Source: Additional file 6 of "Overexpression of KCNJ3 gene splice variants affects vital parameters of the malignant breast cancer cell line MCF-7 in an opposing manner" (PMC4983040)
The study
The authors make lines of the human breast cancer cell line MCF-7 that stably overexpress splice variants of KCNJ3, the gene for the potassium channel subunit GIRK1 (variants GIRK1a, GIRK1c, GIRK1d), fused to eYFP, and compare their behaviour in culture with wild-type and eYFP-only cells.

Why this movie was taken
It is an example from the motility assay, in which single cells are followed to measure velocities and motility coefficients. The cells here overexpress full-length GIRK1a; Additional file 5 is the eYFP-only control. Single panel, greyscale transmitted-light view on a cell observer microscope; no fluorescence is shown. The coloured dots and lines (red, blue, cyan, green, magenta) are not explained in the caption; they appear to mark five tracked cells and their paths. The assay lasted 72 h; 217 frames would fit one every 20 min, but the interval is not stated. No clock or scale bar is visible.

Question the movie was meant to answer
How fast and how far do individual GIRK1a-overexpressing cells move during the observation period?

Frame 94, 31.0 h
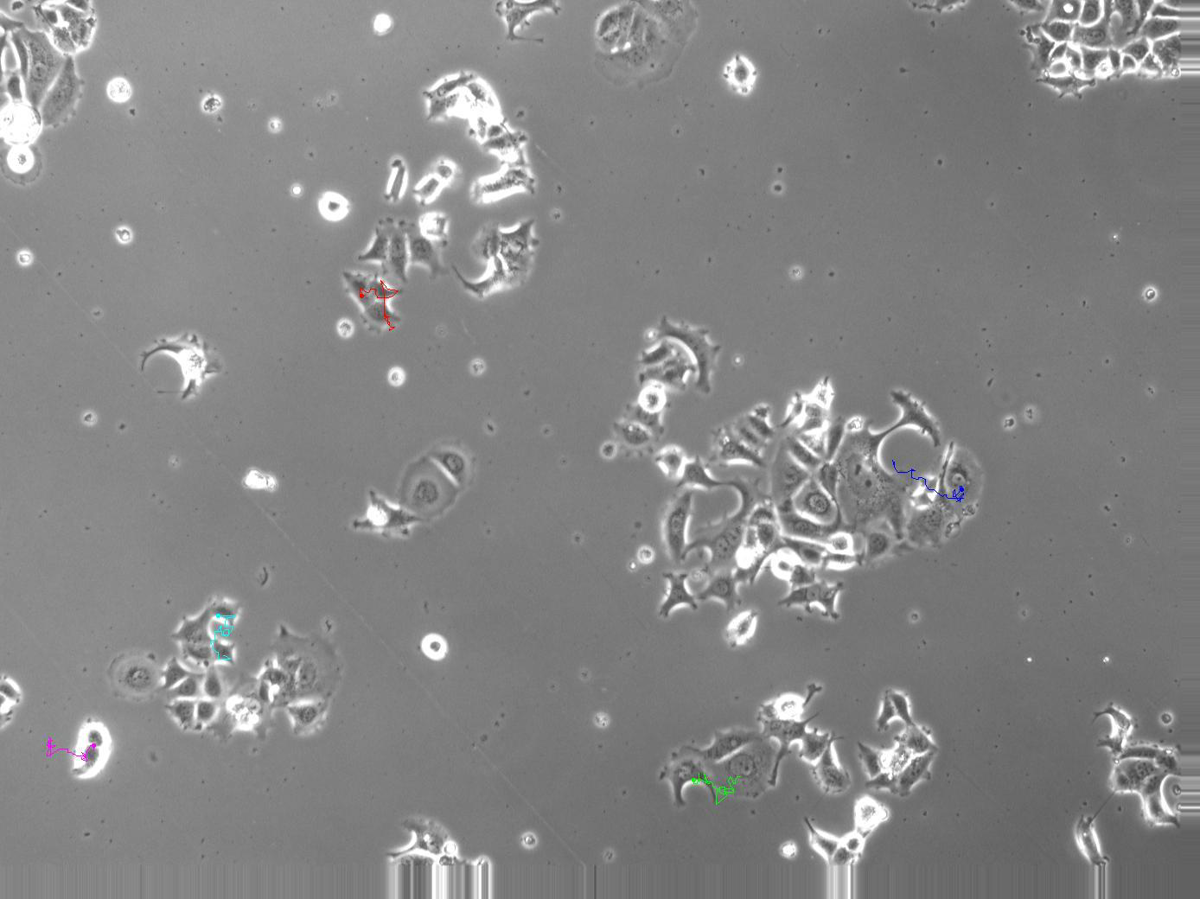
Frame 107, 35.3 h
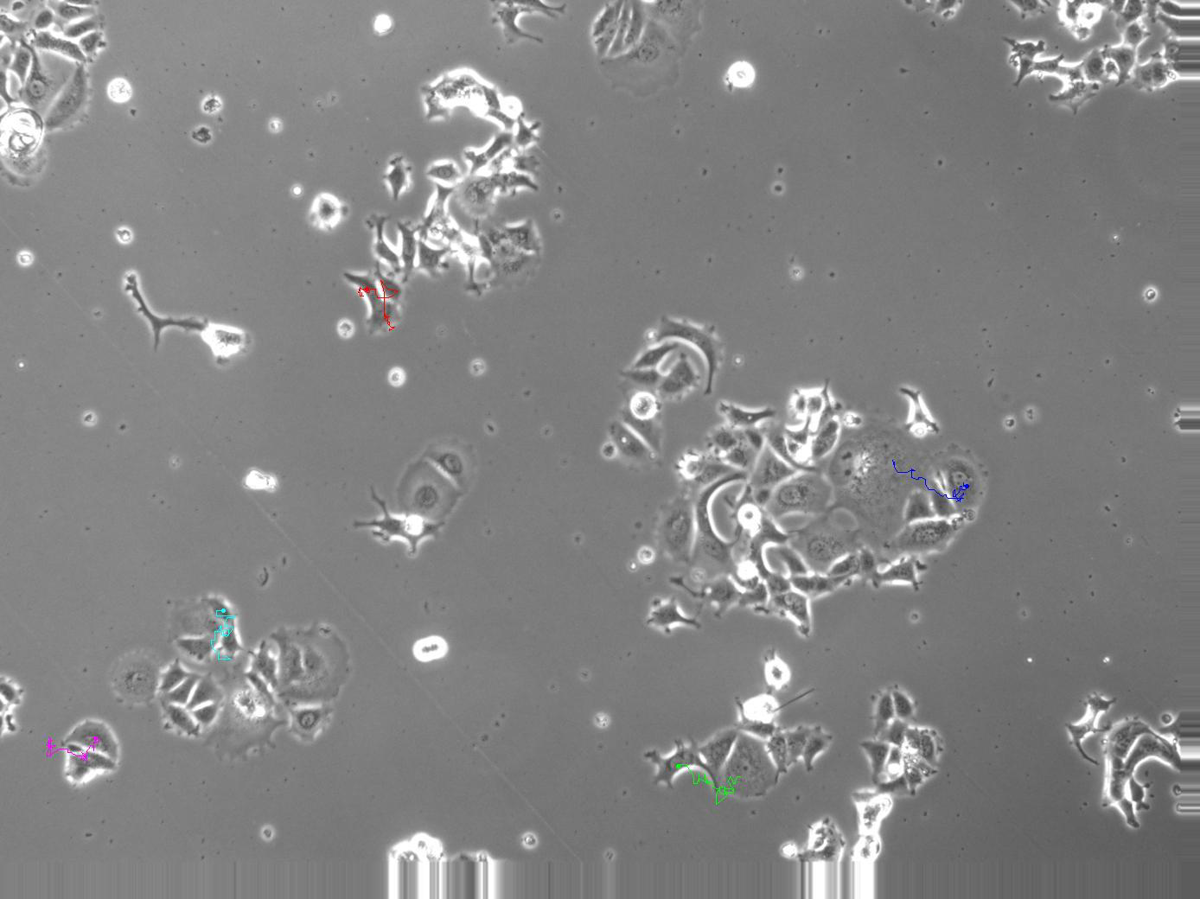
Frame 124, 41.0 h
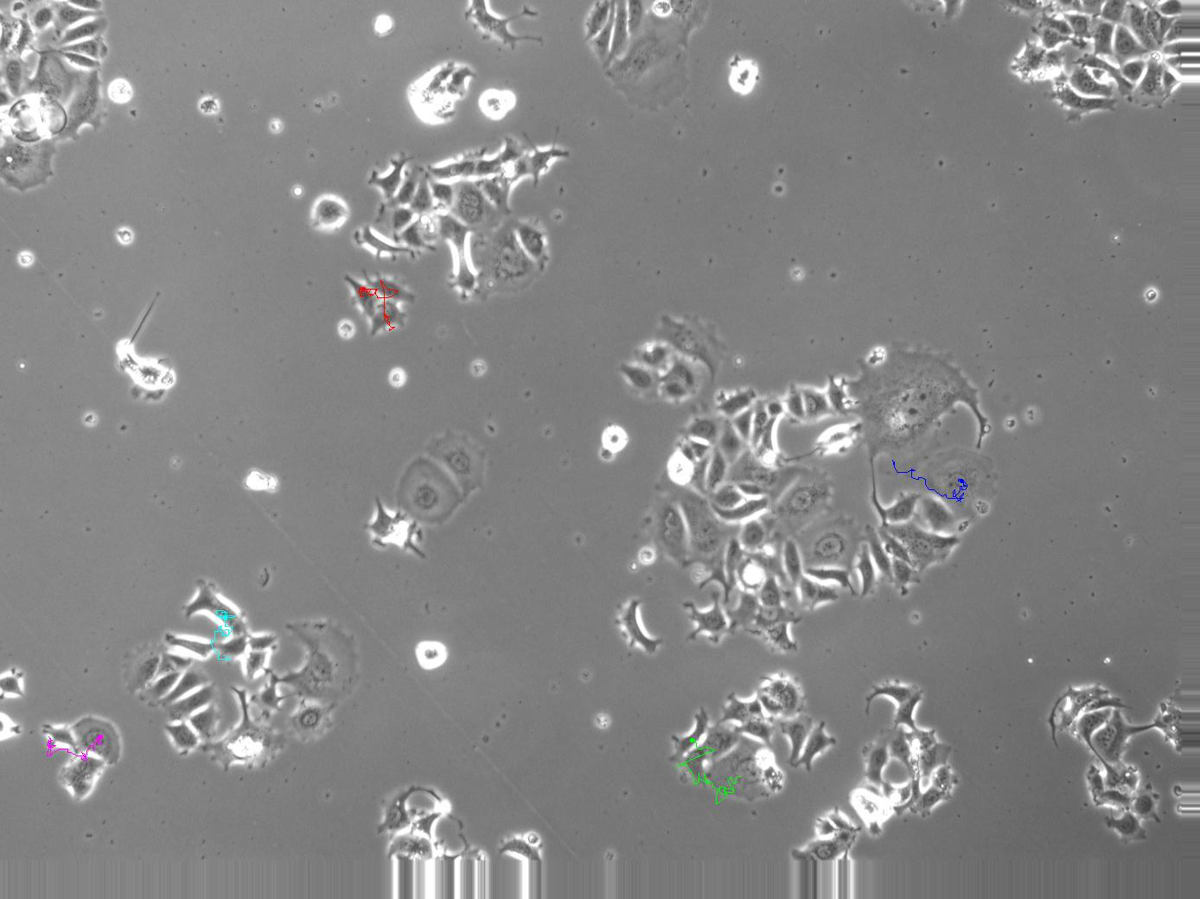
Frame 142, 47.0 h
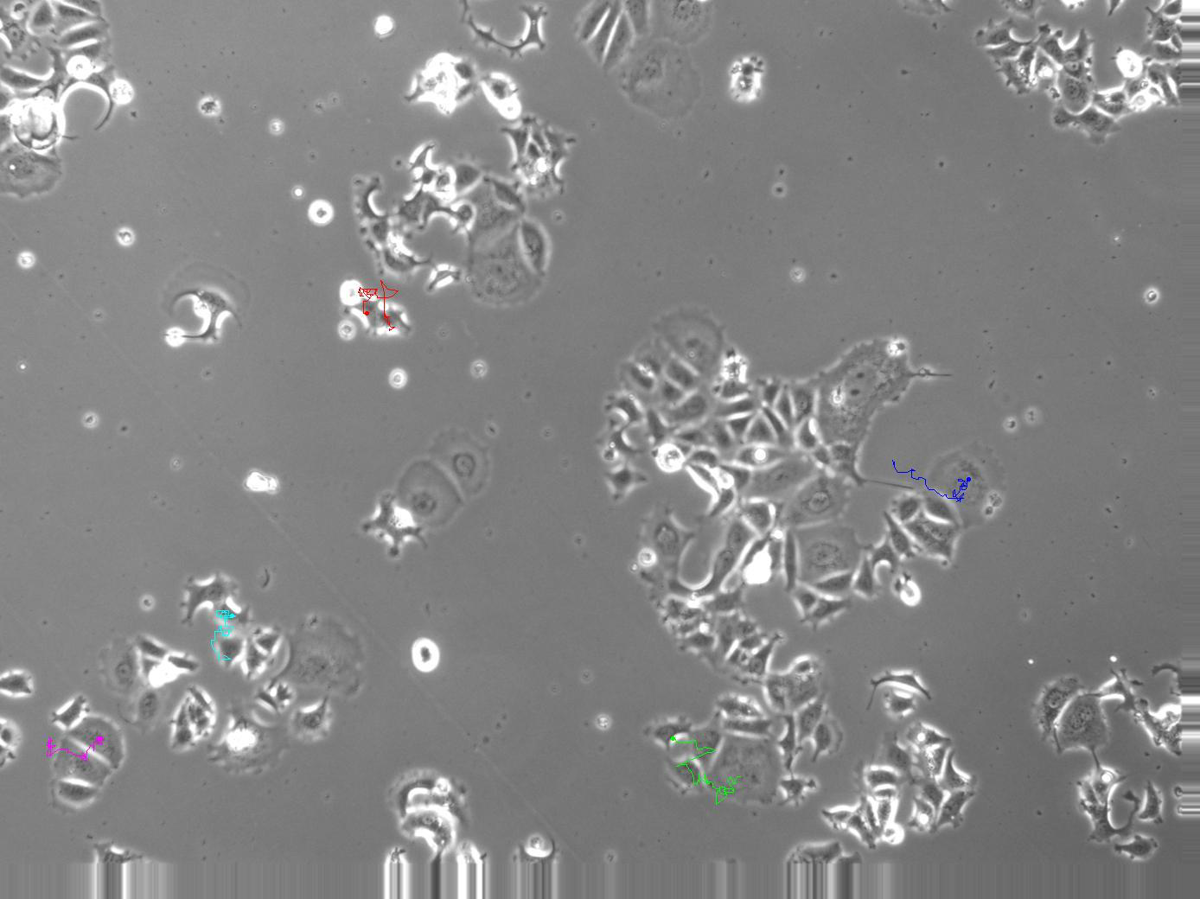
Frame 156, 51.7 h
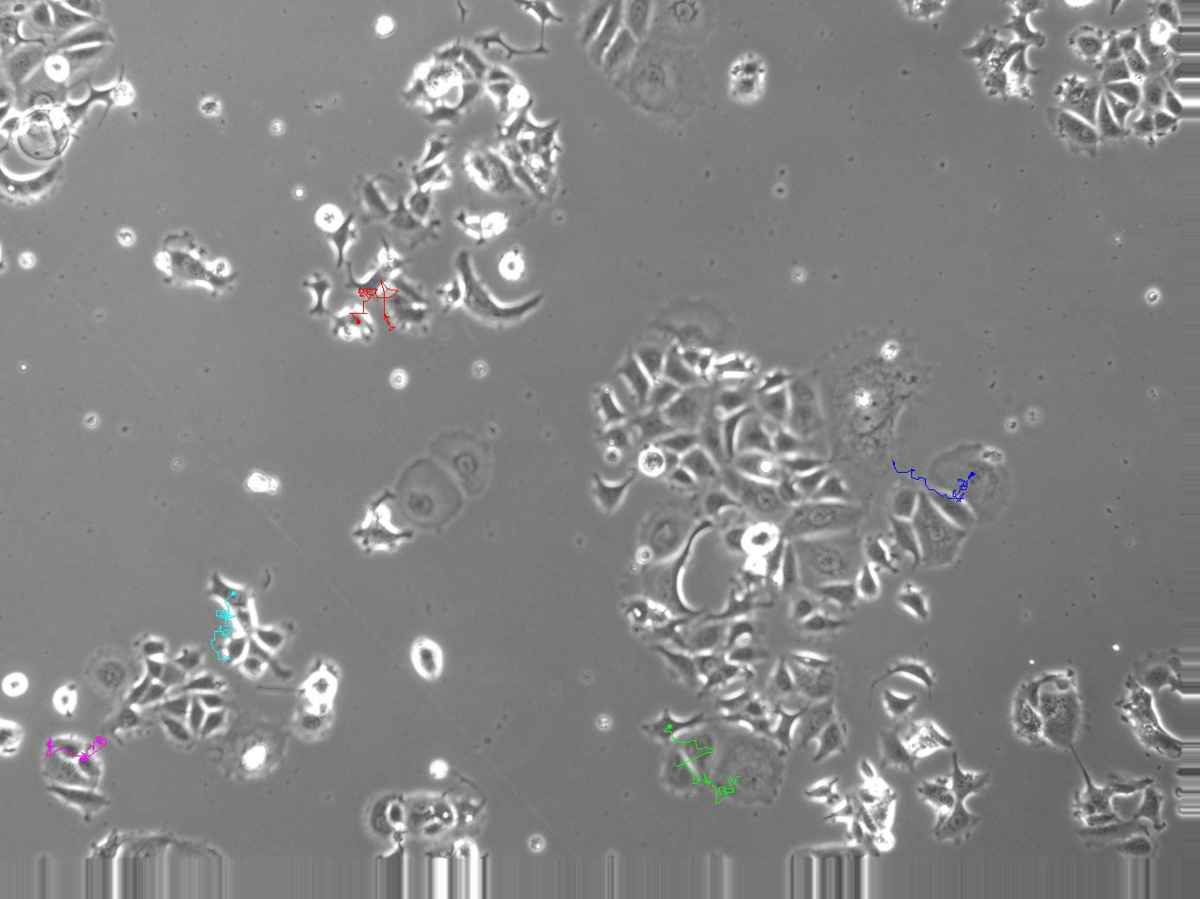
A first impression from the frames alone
A lone cell switches from a stationary spiky state to repeated disc-crescent-bar cycling, and its travel starts at about the same time. Seen: for about 30 h the cell stays small, spiky and nearly in place. Around 31 h it becomes a crescent, then grows a long branched process, then alternates between disc, crescent and bar to the end, often within an hour or two. Nearly all its net travel, larger than that of the tracked cells, falls after the switch. Inference: the late start looks like a change of state rather than a constant property, perhaps Rho/ROCK-myosin excitability coupled to adhesion. A shape cycle that ratchets by asymmetric release of anchors would turn contraction into displacement. A potassium channel could tune it through membrane voltage and calcium, but nothing here shows that.

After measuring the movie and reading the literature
A quiet lone cell starts contracting and travelling
One isolated breast cancer cell spreads slowly almost in place for about 30 hours, then repeatedly flattens, caves into a crescent, collapses and spreads again, and most of its net travel falls in that second period; one cell in the control movie shows a slower, less clear version.

The cause of this behaviour is untested: the movie holds no inhibitor, reporter or population count. What is seen is one cell. Of six isolated cells viewed over time by eye, one shows a sharp onset with sustained cycling, one eYFP control cell shows a partial version, and four do not.

The cell can be followed through all 217 frames. Until about 31 h it is small and spiky, sometimes bar- or star-shaped. It then becomes a thin disc whose edge caves in, curls into a crescent, collapses and spreads again. The shape change point is frame 94-95 and the step-size change point frame 102. Net travel is 34 px before frame 92 and 222 px after; median 8 h displacement rises from 23 to 59 px. Its path spans 251 px, against 88-113 px for the five tracked cells. Drift, registration jumps and brightness do not explain this.

Several measurements temper the story. The quiet phase is not static: segmented area climbs from the first day, with its change point near frame 74. Later travel is uneven: 30-frame net displacements are 27, 34 and 19 px before, then 40, 107 and 80, and 41 px in the last 36 frames. There is no period and almost no persistence, so this is a random walk, not a directed ratchet. Steps go with changes in length (rho 0.35), but bending itself moves the centroid. The cell is a calm disc at the end.

One eYFP flat cell makes large crescents at about frames 107, 147 and 203, and its nucleus moves about 28 px before frame 90 and 97 px over the next 110, by eye. So crescents do not require GIRK1a. It cycles more rarely, and one cell per line cannot show whether GIRK1a matters. It was also broad long before collapsing and had earlier notches around companion cells, which argues against spread area alone as the trigger.

My best reading, at 0.45, is slow spreading leading into contractile instability; a discrete state change is 0.25. Rho-myosin involvement is inference. The source figures for this assay (7 and 8), the passages read and the supplement text report velocities and motility, not shape cycles; S4 was read but not viewed. The nearest opened paper, PMC4894969, already links shape fluctuation to speed in breast cancer cells. What remains is one late, unstimulated, MCF-7-derived example.

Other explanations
1. Discrete internal state change (cell cycle, polarity, expression), 0.25. For: shape change point is sharp, frames 94-95. Against: area rises for hours first; no division or marker.
2. Interaction with attached dead-cell bodies or debris, 0.12. For: bright bodies cover the small cell early and lie at its edge later; a third is picked up at about frames 167-170 and later left. Against: two bodies stay attached well into the cycling, so losing them is not needed.
3. GIRK1a-dependent tuning through voltage or calcium as the necessary cause, 0.08. For: the paper's GIRK1a cells are faster, tracks here are longer than in eYFP, and the eYFP disc cycles more rarely. Against: crescents occur in eYFP. Untested: expression and channel activity in this cell.
4. Artefact (replacement, drift, splice, focus), 0.03. Against: checks.
5. Field-wide event at 31 h, 0.02. Against: gradual field activity, no brightness step.
Unlisted causes: 0.05.

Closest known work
NEAREST: PMC4894969 (opened, passages). Aspect-ratio fluctuation (shape volatility) correlates with migration speed in breast cancer cells; unstimulated cells are static at low aspect ratio. Same: shape fluctuation and speed rise together. Differs: stimulated by conditioned medium in MDA-MB-231 (also SUM159-PT, T47D). Left as new: one unstimulated, MCF-7-derived cell with late onset and whole-cell collapse.
PMC11378911 (opened, passages): random protrusion-retraction with excitable Rho and myosin feedback. Differs: minutes, local edges, endothelial cells.
PMC7463699 (opened, passages): one non-protruding region gives spreading Rat2 fibroblasts a crescent shape. Differs: no repeated collapse over tens of hours in the passages read.
PMC9395190 (opened, passages): phase-shifted contraction dipoles move cells. Differs: 3D matrix, periods about 8 min.
PMC4328143 (opened, abstract and highlights): contractility fluctuations trigger a stochastic switch. Differs: zebrafish stable-bleb cells.
PMC12629209 (not opened, abstract): Kir channels and oscillating hyperpolarisation in neutrophil tail retraction. Lead only.
PMC9563996 (not opened, abstract): spontaneous mode switching in Dictyostelium.

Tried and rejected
Preferred period: none. Cell replacement: rejected. Field event at 31 h: rejected. Crescents exclusive to GIRK1a: rejected by 1 eYFP cell. Debris loss as a needed trigger: bodies persist. Pure area threshold: weakened by the eYFP disc. Directed ratchet: not supported, persistence about zero. An eYFP lone tracked cell divides and stays round; in the main movie a spiky cell, a round dividing cell and a partly cropped flat cell show no sustained cycling. First segmentation returned nothing; the cropped rerun lost frames 182-186 and 202-217, then filled by hand. No micrometre conversion: no scale in the movie.

